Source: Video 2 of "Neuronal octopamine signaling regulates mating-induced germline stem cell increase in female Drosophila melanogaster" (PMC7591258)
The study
The authors ask how mating affects germline stem cells in the ovary of adult female Drosophila melanogaster, and test whether the neurotransmitter octopamine, its receptors and calcium signalling in ovarian somatic cells have any part in it.

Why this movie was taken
It is the octopamine-treated half of a pair; Video 1 is the same preparation without octopamine. Ovaries from virgin females were dissected and kept in Schneider's medium, and a germarium (the anterior tip of an ovariole) was filmed on a confocal microscope with a 40x water-immersion lens. Genotype: Tj-GAL4 > UAS-GCaMP6s, UAS-mCD8::RFP; Tj-GAL4 is active in ovarian somatic cells. Green is GCaMP6s, brighter when calcium rises; red is the membrane marker mCD8::RFP. Single panel, with a clock running from 0 to 278 s over 86 frames (about 3.3 s apart; the methods say 4 s). The moment of octopamine addition is not marked. The caption gives 100 mM octopamine, the main text 100 µM. No scale bar.

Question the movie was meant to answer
Does calcium in the somatic cells of the germarium change when octopamine is given, and if so, where and when?

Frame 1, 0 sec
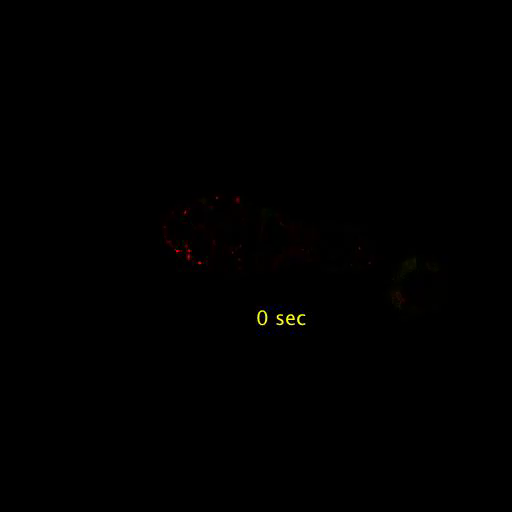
The system is an ovariole tip from a virgin female, where somatic cells house and regulate the germline. In a germarium, terminal filament and cap cells form the anterior niche that holds two or three germline stem cells. Behind them, escort cells wrap the stem cells' differentiating daughters in thin processes, and follicle cells then enclose each cyst. Tj-GAL4 drives the reporters in somatic cells, chiefly escort and follicle cells, so the germline should stay dark and appear only as the space they surround.

Octopamine is the insect counterpart of noradrenaline. In other tissues, some of its receptors act through G proteins to release calcium from the ER, while others mainly raise cAMP. The experiment asks whether octopamine raises calcium in these cells, which could let a neural signal reach the stem cells through their somatic neighbours.

At the start, the somatic cells look calcium-quiet: GCaMP6s is barely detectable along the tissue, with only faint patches at one edge and in a separate rounded structure, probably a neighbouring egg chamber. mCD8::RFP marks a sparse, punctate outline around a dark interior, presumably germline; the puncta may be membrane folds or endocytic vesicles. With labelling this weak, I cannot yet tell which end is anterior, and low GCaMP6s may partly reflect low expression.

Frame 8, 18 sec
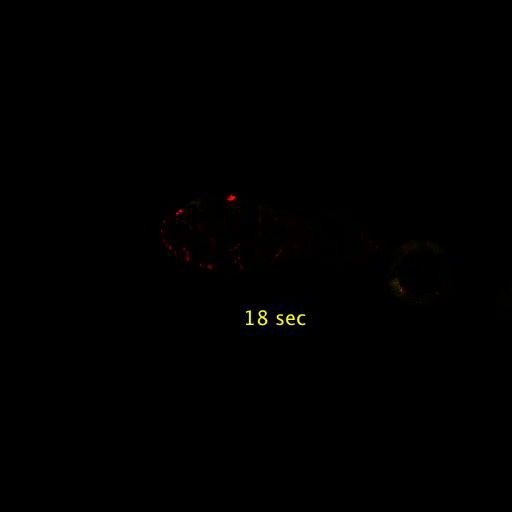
The germarium's somatic cells remain calcium-quiet through the first 18 s: GCaMP6s stays faint along the tissue, with no rise spreading between cells. Either octopamine has not yet reached them or they have not yet responded; without a marked addition time, I cannot separate these.

The tissue does move, mostly in the first few seconds. The neighbouring rounded structure shifts and now shows a thin somatic rim around a dark interior, which fits follicle cells enclosing germline and supports calling it an egg chamber. The muscular sheath around ovarioles can contract, but passive settling would look the same. The strong mCD8::RFP spot on the germarium's edge brightens during this movement, so it probably came into focus.

After the movement slows, GCaMP6s strengthens slightly in a small patch of the chamber's rim, from about 8 to 16 s. This may be a spontaneous calcium rise in one or two follicle cells, but a residual focus change could also explain it.

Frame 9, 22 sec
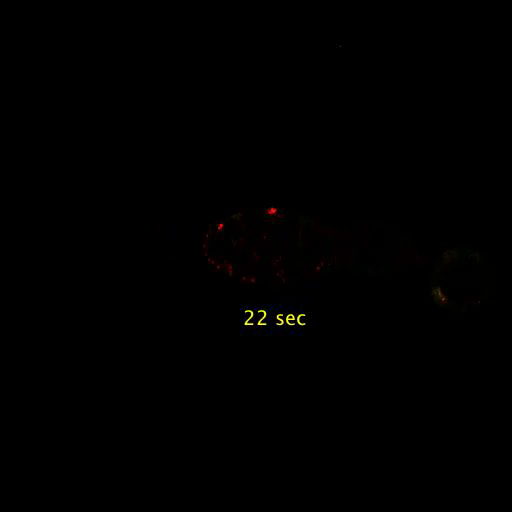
The somatic cells still show no calcium response, but the whole preparation is abruptly displaced. Germarium and egg chamber jump together in about 4 s, with almost the same direction and distance, only a slight rotation and no measurable change in the spacing between them. A contraction of the muscular sheath should shorten the tissue or pull its parts unequally, so this looks like a passive push. Fluid entering the dish would do this, and this may be when octopamine is added, but a nudge of the dish or stage would look the same.

GCaMP6s stays faint in the germarium's somatic cells, and the small patch in the chamber's follicular rim persists without brightening or spreading to its neighbours. The cells therefore show no immediate calcium rise to the mechanical disturbance. The mCD8::RFP puncta keep roughly their arrangement along the germarium's edge, with small differences that a focus shift could explain.

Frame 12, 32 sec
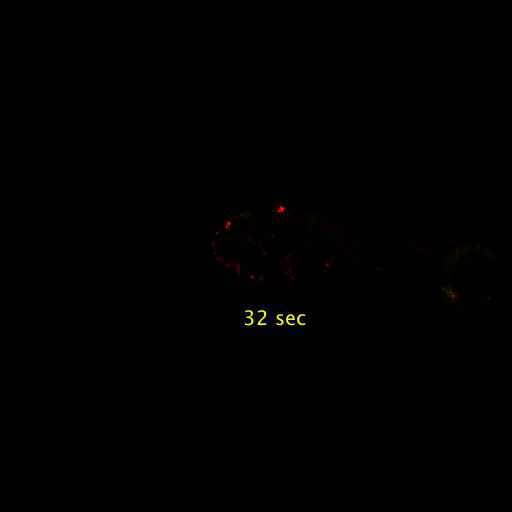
The somatic cells of the germarium remain calcium-quiet about 10 s after the push. GCaMP6s stays close to its starting level, and the faint patches on the germarium's edge and at the transverse band further along change no more than they flicker between scans. If octopamine entered with the push, it has not yet raised calcium detectably; diffusion through the sheath and into the tissue could account for such a delay, but the addition time is still a guess.

The tissue keeps drifting the same way, fastest over the first 4 s and then more slowly, with germarium and egg chamber moving nearly together. This fits passive settling better than muscle contraction.

In the chamber's follicular rim, the GCaMP6s patch fades somewhat while more of the rim becomes faintly visible. A small calcium rise may be ending there, but the altered view of the rim makes a focus shift at least as likely. The rows of mCD8::RFP puncta inside the germarium persist, probably marking somatic membranes between germline cysts.

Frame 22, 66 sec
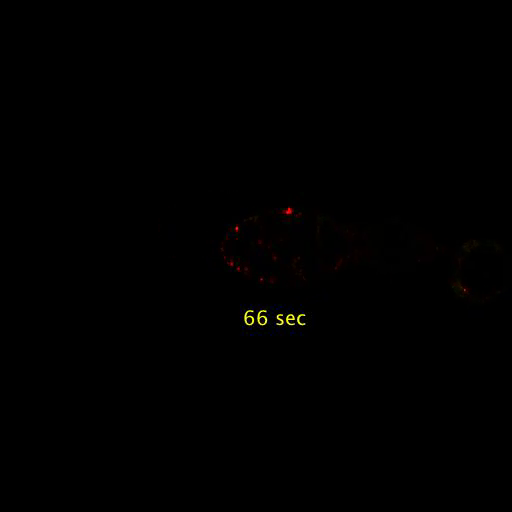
The germarium's somatic cells still show no calcium rise 44 s after the push. GCaMP6s remains faint, and the patches on the germarium's edge and at the transverse band end slightly dimmer, with no wave passing between cells. If octopamine entered with the push, the lag is getting long for the tissue alone: a small molecule should diffuse across tens of micrometres within seconds, so slow mixing in the dish would better explain the delay than the tissue diffusion I suggested earlier. Octopamine may also not have been added yet.

The tissue drifts slowly and pivots by a couple of degrees while germarium and egg chamber keep their spacing, again passive settling. The chamber's follicular rim flickers without a sustained GCaMP6s rise.

mCD8::RFP puncta persist around the germarium's blunt end, and an inner row closes off a rounded dark space. This may be a cyst being enclosed by follicle cells, which would make the blunt end posterior, but the labelling is too sparse to be sure.

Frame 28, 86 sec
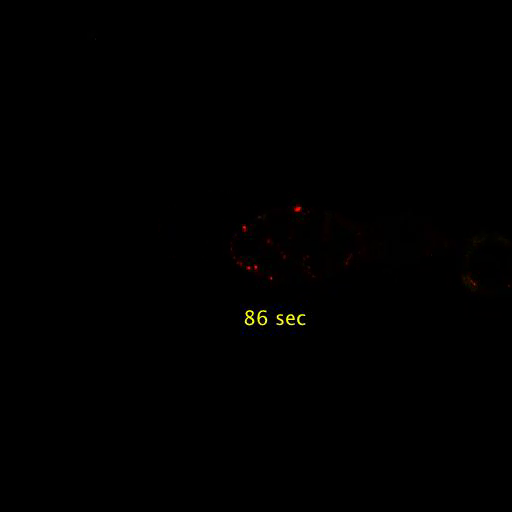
The germarium's somatic cells remain calcium-quiet through 86 s, just over a minute after the push. GCaMP6s at the germarium's edge and transverse band stays faint or dims slightly, and no rise spreads between cells. If octopamine entered with the push, even slow mixing has to account for a long delay; it may not yet have reached the cells, or these cells may respond only weakly.

The tissue is nearly still until about 78 s, then drifts faster as germarium and egg chamber move together, keeping their spacing within a slight pivot. That is still passive carriage, perhaps by fluid flow, with no sign of sheath contraction.

One mCD8::RFP punctum at the germarium's edge disappears as its neighbour sharpens, probably through a small focus change, which could also explain the GCaMP6s dimming. The chamber's follicular rim shows no clear sustained rise.

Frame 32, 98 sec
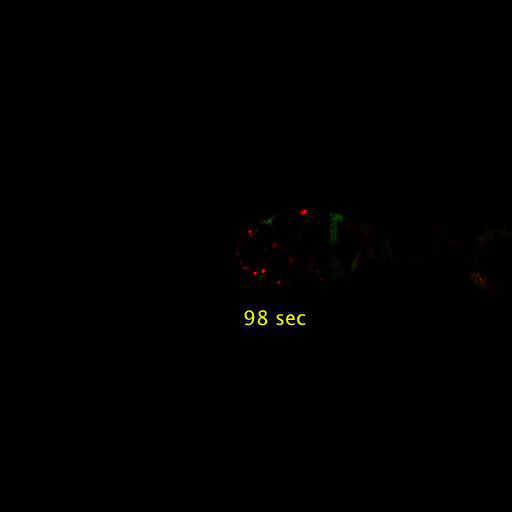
The germarium's somatic cells now raise calcium, the first clear response in the movie. GCaMP6s strengthens slightly in the edge cell by 92 s, then sharply there and along the transverse band by 96 s. By 98 s the band is brighter still, and signal appears at the germarium's tapering end and faintly in the tissue beyond. mCD8::RFP changes little, so focus alone cannot explain it. Near-simultaneous onset at separate sites suggests a shared diffusible stimulus, probably octopamine, more than a cell-to-cell wave. Receptor-driven ER release is plausible, but calcium entry would look the same.

The earlier push is now a weaker candidate for addition; the faster drift after 78 s fits better, though neither is proven.

The edge cell's triangular body and thin inward process resemble an escort cell, so the blunt end may be anterior, contrary to my earlier suggestion. The band could be escort or early follicle cells between cysts. The egg chamber's follicular rim shows no comparable rise.

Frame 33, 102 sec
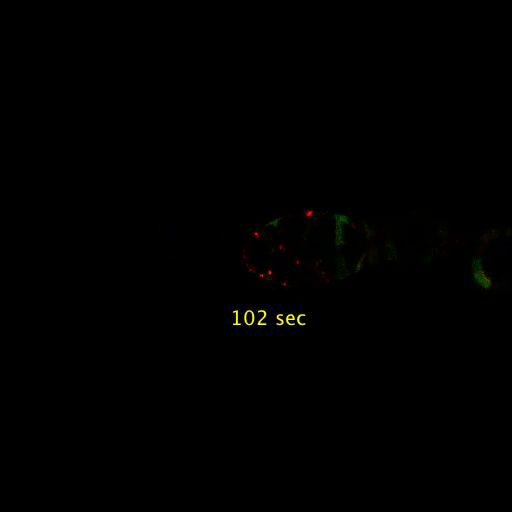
Calcium now rises in the egg chamber's follicle cells, about 4 to 6 s after the germarium's band. GCaMP6s brightens sharply along the chamber wall facing the germarium, while mCD8::RFP there does not rise with it, so a focus change alone is unlikely. My last note's contrast between germarium and chamber was therefore mostly one of timing.

The edge cell holds its 98 s level and the transverse band climbs a little further. Behind the band, the cells around the germarium's last rounded dark space are still rising steeply: their GCaMP6s grows by about two thirds in this one interval with little change in mCD8::RFP, and the faint signal in the tissue beyond also strengthens. Onset has run roughly from the germarium's blunt end toward the chamber, with weaker responders filling the stretch between. An advancing front of octopamine could produce that order, as could a signal relayed between cells or slower responses in older follicle cells.

Only part of the follicular rim responds, perhaps because that side was reached first. Germarium and chamber still drift together, which suggests passive carriage, possibly by the flow delivering octopamine.

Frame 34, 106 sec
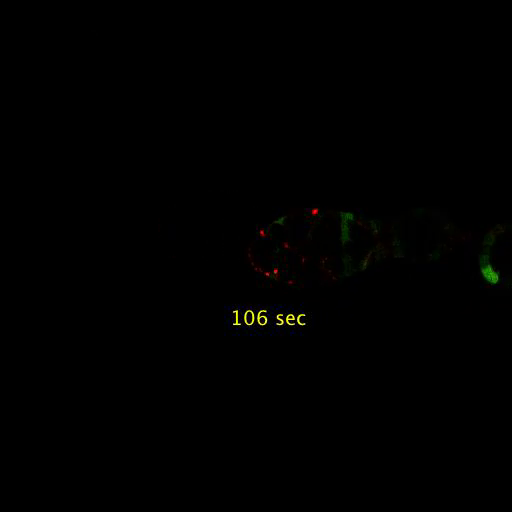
The egg chamber's follicle cells are still raising calcium, and so are the cells at the germarium's posterior; only the transverse band and edge cell have levelled off. GCaMP6s climbs steeply in one small group of cells in the chamber wall facing the germarium, and mCD8::RFP there does not rise with it. The next cells along the rim stay near their 102 s level, and those beyond now show a faint signal. The sharp step between bright and dim neighbours suggests that each cell sets its own response, perhaps through receptor number, calcium stores or reporter level. If calcium is passing between neighbours, it is not equalising them on this timescale.

In the germarium, the band and edge cell hold about 10 s after onset, so their rise is not a brief spike. The cells around the rounded dark space behind the band gain roughly another quarter in GCaMP6s, a slower rise than the band's, probably early follicle cells enclosing a cyst. Between germarium and chamber, faint GCaMP6s now partly outlines another rounded dark space, possibly a younger, weakly labelled egg chamber.

The chamber drifts slightly further than the germarium, so their spacing widens a little; uneven drag or sheath movement could do this.

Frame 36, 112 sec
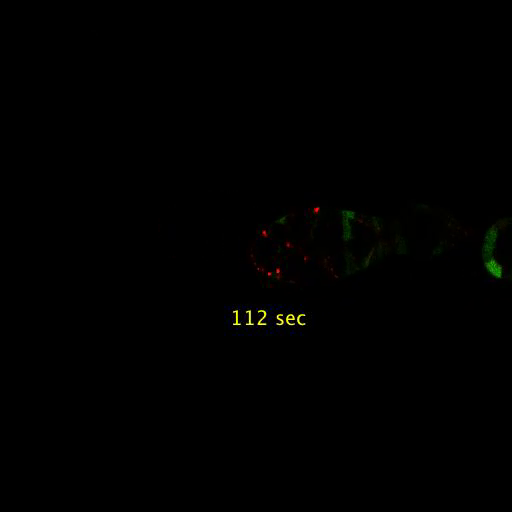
More follicle cells in the egg chamber's wall now raise calcium, while the first strong responders stop climbing. Between 106 and 112 s, GCaMP6s brightens along the rim beyond the bright group until those cells reach a fairly even, intermediate level; mCD8::RFP does not rise with it. The bright group holds near its peak or dims slightly, and the step between it and its neighbours remains. Cells further along the rim brighten at least as early as some nearer the bright group, so a simple cell-to-cell wave fits poorly. Cells responding to the same octopamine with different delays and strengths seems likelier, though gap-junction coupling cannot be excluded.

In the germarium, the transverse band holds about 16 s after onset, while the cells around the dark space behind it go on rising, by about a fifth since 106 s. A second thin process, running inward between the edge cell and the band, has also become visible in GCaMP6s, so the edge cell is not the only responder near the blunt end. The edge cell itself looks slightly dimmer, from early recovery or a focus shift. Faint GCaMP6s outlines the weakly labelled young chamber a little more fully.

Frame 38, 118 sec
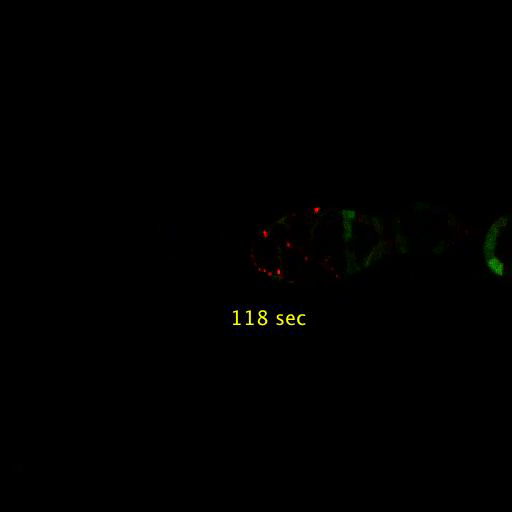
Calcium is now high in all the responding groups, and the rise is ending in most of them while it still reaches a few more of the egg chamber's follicle cells. The cells around the dark space behind the germarium's band level off at about eight times their resting GCaMP6s, roughly 20 s after the band began to rise. The transverse band stays elevated and its dimmer half strengthens slightly, so its cells still have calcium entering or being released about as fast as they remove it.

The edge cell holds its 112 s level at 116 s and then drops to roughly 60% of it at 118 s. That is a single scan, so it could be early recovery, a brief fluctuation or a small focus change, and I cannot call it a fall yet.

In the chamber wall, GCaMP6s reaches cells further from the bright group, which itself holds a plateau. Recruitment there now looks more progressive than I suggested at 112 s, so a relay between neighbours regains some ground, though staggered octopamine arrival would look similar. In other work on egg chambers, calcium does travel between follicle cells through the gap-junction protein Inx2 (PMC5256874). The small drift is too slight to suggest sheath contraction.

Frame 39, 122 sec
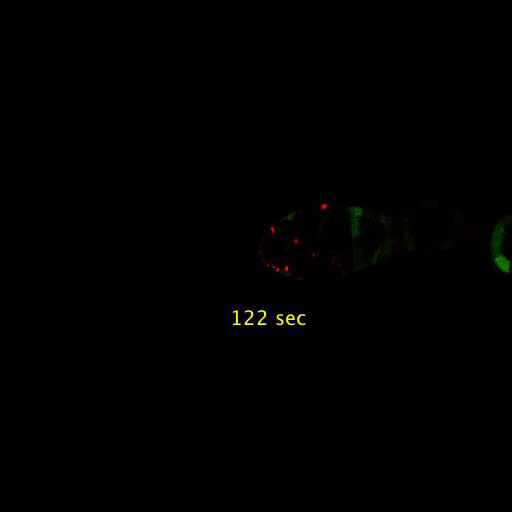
The responding somatic cells hold their calcium elevated, with no clear new recruitment in these 4 s. GCaMP6s stays close to its 118 s level in the germarium's transverse band, about 26 s after onset, and around the dark space behind it. The egg chamber's follicular wall also keeps its pattern, with the strong group still set off from its dimmer neighbours. Such a plateau probably needs continued receptor signalling, with release or entry balancing removal, although slow calcium clearance or GCaMP6s's own slow decay could help sustain it.

The germarium's edge cell is back near its 112 to 116 s level, so the drop at 118 s lasted one scan. So brief a dip is no evidence of recovery; a small focus change as the tissue moves, or noise in a small dim cell, would explain it as well as a real calcium fluctuation.

Germarium and chamber jump together with almost the same direction and distance, so this again looks like passive displacement rather than sheath contraction. It carries part of the chamber out of view, limiting what can be said about further spread there.

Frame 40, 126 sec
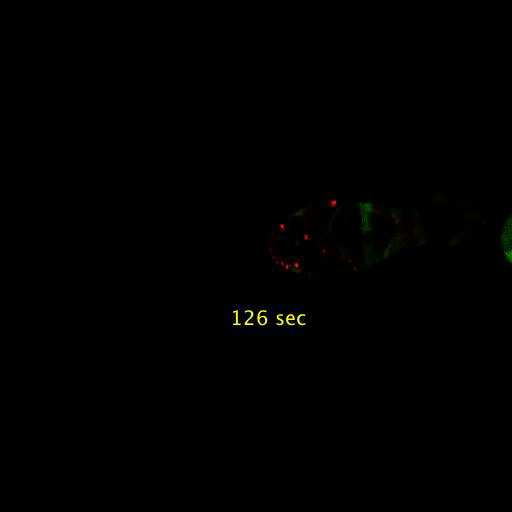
The responding somatic cells keep their calcium elevated, with no new recruitment visible over these 4 s. GCaMP6s in the germarium's transverse band stays near its 122 s level about 30 s after onset, and any slight dimming is within scan-to-scan flicker. The edge cell looks a little fainter again, but it has now dipped and recovered while the tissue moved, so I cannot call this recovery.

The weak signal helps with anatomy. Past the band lies a rounded dark space, probably a germline cyst, then a narrow neck, the weakly labelled young chamber and the strongly responding one. That order suits an ovariole with its anterior at the blunt end, and makes the band more likely to be early follicle cells separating cysts than escort cells.

The whole ovariole shifts together with its spacing nearly unchanged, again passive carriage. This removes more of the responding chamber from view, including part of its brightest group, so its lost signal is not calcium recovery.

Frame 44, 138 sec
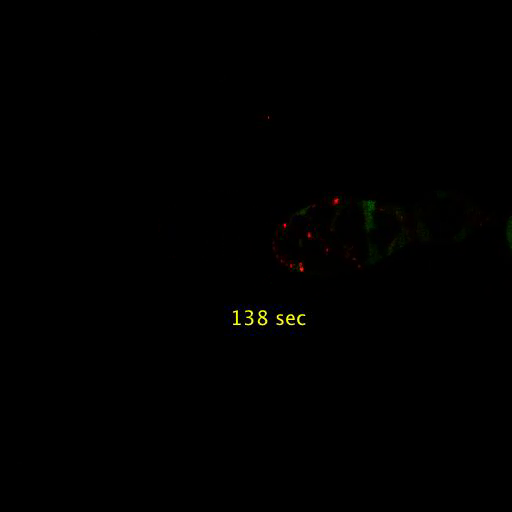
The somatic cells behind the germarium's band are the first to lose calcium, while the transverse band holds its plateau. Around the rounded dark space behind the band, GCaMP6s falls by roughly 15% between 126 and 138 s with mCD8::RFP unchanged, so this is probably real clearance rather than a loss of focus. The band stays near its 126 s level about 42 s after onset, with no new cells recruited. A plateau this long makes slow GCaMP6s decay, measured in seconds at most in other cells, an unlikely sole cause. Continued receptor signalling, probably with calcium entry as well as store release, fits better, though slow clearance remains possible. The band's two halves also keep their difference in brightness, so any coupling between these cells is not evening out their signals.

The edge cell's GCaMP6s drops for one scan at 136 s and is back by 138 s, about as bright as before, so it shows no lasting recovery.

Between 128 and 132 s, several mCD8::RFP puncta near the blunt end fade or change arrangement. They may be moving vesicles, but a slight tilt of the drifting tissue is likelier. The drift leaves little of the responding egg chamber in view, so its follicle cells' recovery can no longer be judged.

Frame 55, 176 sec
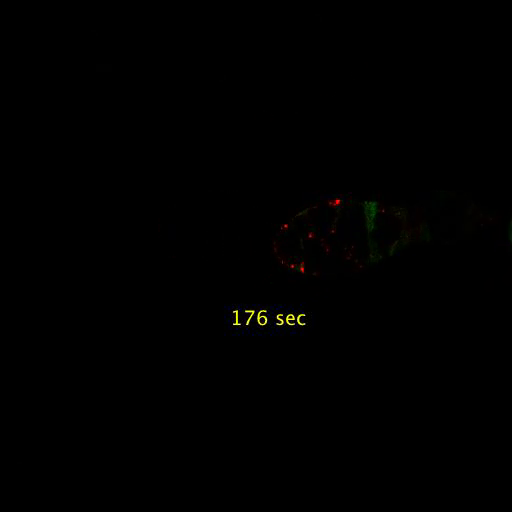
The somatic cells now clearly differ in how long they hold calcium. GCaMP6s around the dark space behind the germarium's band has fallen by almost a quarter more since 138 s and by about 40% from its peak, while mCD8::RFP there has not dropped. These probable early follicle cells are recovering, with pumps clearing calcium faster than it enters or is released, perhaps because they have fewer receptors or are desensitising. The weakly labelled young chamber also dims, more on one side than the other. The transverse band keeps most of its signal about 80 s after onset, both halves losing less than a tenth. The steady band makes bleaching or a general loss of octopamine less likely as the cause.

The edge cell stays near its 138 s level except for single scans at 156 s, which reverses in the next scan, and at 176 s. Dips this brief in a small, dim cell are too weak to show calcium fluctuation. The tissue barely moves sideways now, but a slight tilt remains possible, since mCD8::RFP puncta also change: one appears on the inner row by about 156 s and persists. No new cells are recruited.

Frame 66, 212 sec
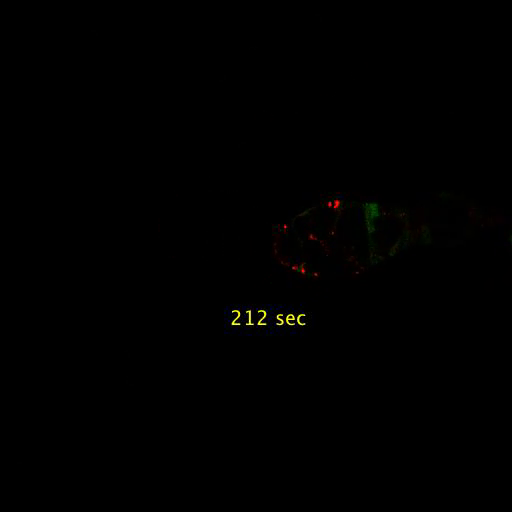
The transverse band's somatic cells still hold calcium above rest at 212 s, nearly two minutes after onset, with no sign of a second wave or newly recruited cells. GCaMP6s in the band's brighter half stays strong, though by 212 s it is concentrated in a compact patch beside a dimmer strip, perhaps neighbouring cells holding different calcium levels. The dimmer half does not fade. The cells behind the band pause in their decline and hold at about 60% of their peak, so they too keep calcium above rest. Continued receptor signalling with calcium entry remains a plausible support for these plateaus.

The edge cell now dims more lastingly than in its earlier one-scan dips: GCaMP6s drops at 186 to 188 s, returns only partly, and by 206 to 212 s sits about a third below its 176 to 182 s level. Its mCD8::RFP falls as well, by about a fifth, so part of the loss may be a change of focus. Its signal is now a thin curve bending inward around a rounded dark space, which fits an escort cell process wrapping germline. Elsewhere the strong mCD8::RFP edge spot separates into two and another punctum sharpens, which also suggests a slow focus shift.

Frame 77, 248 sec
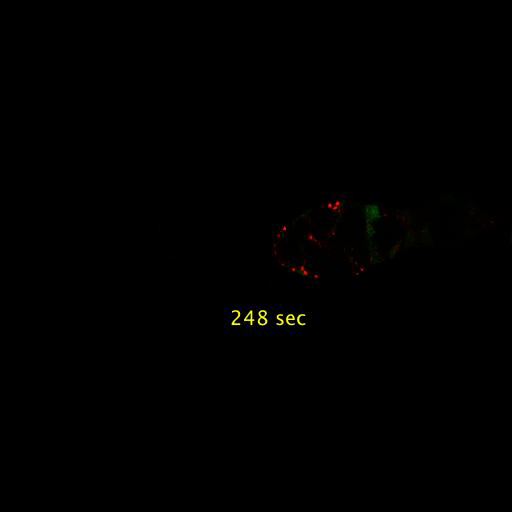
Calcium falls again in the cells behind the transverse band, while the band itself stays high about 150 s after onset. Around the dark space behind the band, GCaMP6s drops by about a quarter from 212 to 248 s and reaches less than half its peak, with mCD8::RFP steady, so real recovery is likely, with pumps outpacing a waning release or entry. Desensitising receptors could cause that; the persistent band argues against octopamine having gone everywhere. The band's compact bright patch also declines, by roughly 15%, slowly enough that bleaching could contribute.

The edge cell's curved outline is still clear at 218 s, then thins and is only a trace by 242 to 248 s. Most of this loss comes between about 232 and 242 s, and mCD8::RFP in the same place falls by a similar fraction. The process has therefore probably slipped out of focus, and its calcium can no longer be judged. The second thin process, nearer the band, keeps its faint GCaMP6s.

Other mCD8::RFP structures do not fade: the strong edge spot resolves into three, and a second punctum appears near the blunt end, from a slow focus shift or moving vesicles. No new cells are recruited.

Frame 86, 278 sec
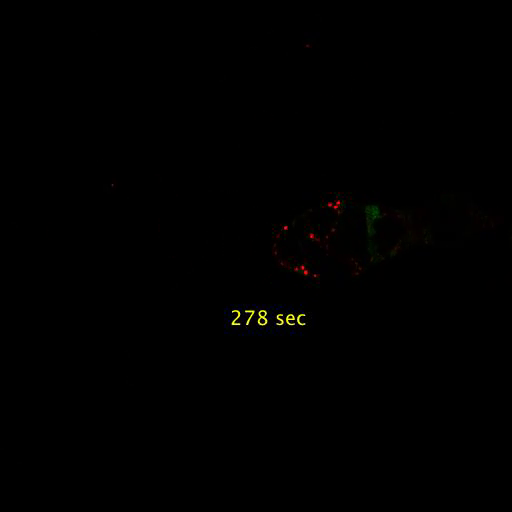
The transverse band's somatic cells still hold calcium above rest at the movie's end, about three minutes after onset, at more than three quarters of their peak GCaMP6s. Both halves decline only by about a tenth since 248 s, so release or entry still nearly matches removal. The cells behind the band keep falling, to about 40% of their peak, with mCD8::RFP unchanged, so they are recovering but not yet at rest. The edge cell's GCaMP6s is back to about its resting level, but its mCD8::RFP is only about half what it was before the response, so the cell is probably largely out of the focal plane. No new cells are recruited.

mCD8::RFP puncta along the inner row rearrange slightly, and those beside the band weaken, through vesicle movement or a small focus shift.

Overall, calcium rises late, first in the germarium and seconds later in the egg chamber's follicle cells, and lasts differently in different cells. That fits an octopamine response, and the untreated Video 1 shows no comparable rise over the same 278 s, only faint, local flickers. With the addition time unmarked and one ovariole in each movie, attributing it to octopamine still needs repeats. The movie shows no effect on stem cells themselves.

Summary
In the ovariole, somatic cells surround and regulate the germline, so a calcium signal in them could carry neural information toward the stem cells. Until about 90 s these cells stayed calcium-quiet, with GCaMP6s barely detectable even when the tissue was abruptly displaced at about 22 s. Between 92 and 98 s, calcium rose in an edge cell resembling an escort cell and in a transverse band, probably of early follicle cells, which may include follicle stem cells. Cells around the dark space behind the band rose more slowly, peaking at 116 to 122 s. Follicle cells in the neighbouring egg chamber followed at about 102 s, and more of its wall responded through 118 s before it drifted out of view. mCD8::RFP did not rise in parallel, so focus alone cannot explain the response. The band held a plateau for about three minutes, ending above three quarters of its peak. The cells behind it lost about 60% of their peak with steady mCD8::RFP, so they were recovering. The edge cell faded to a trace by 248 s, but its mCD8::RFP faded too. Receptor-driven store release sustained by calcium entry would fit, but the movie does not identify the calcium source.

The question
Largely answered for this ovariole. Somatic calcium clearly changes: GCaMP6s is faint at 0 and 66 s, rises from 92 to 98 s in the germarium, appears in the chamber's follicle cells at 102 s, is strong in both at 112 s, and persists in the transverse band at 138 and 278 s. The response is patchy: near the blunt, probably anterior end, only the edge cell and one other thin inward process clearly respond. The untreated Video 1 shows no comparable rise over the same time, which supports octopamine as the cause. The addition time is unmarked, each movie shows one ovariole, and the stated doses conflict, 100 mM or 100 µM, so repeats still matter. The movie cannot identify the receptor, firmly name the cell types or show an effect on stem cells.

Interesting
1. Neighbouring follicle cells keep a sharp brightness step (106 to 122 s). They may differ in receptors, calcium stores or reporter level, with weak coupling between them, although in other work calcium spreads between follicle cells through the gap-junction protein Inx2 (PMC5256874). The step is clear; its cause is uncertain. Ionomycin at the end would give each cell's maximum GCaMP6s signal, and gap-junction blockade would test coupling.

2. The band's calcium stays high while the cells just behind it recover. Neighbouring somatic cells may differ in calcium entry or receptor desensitisation. I am confident of the band's plateau and fairly confident of the recovery behind it, but not of any recovery in the edge cell, which probably left focus; its earlier dips lasted only one or two scans. Volume imaging with cell-type markers, calcium-free medium and octopamine washout would test this.

3. The response runs along the ovariole: edge cell, band, cells behind the band, then the chamber 4 to 6 s after the band. This could reflect octopamine arrival, a relay or slower follicle cells. The order is clear here, but it is one ovariole. Adding octopamine with a tracer dye from either side would separate these: a delivery front should reverse the order.

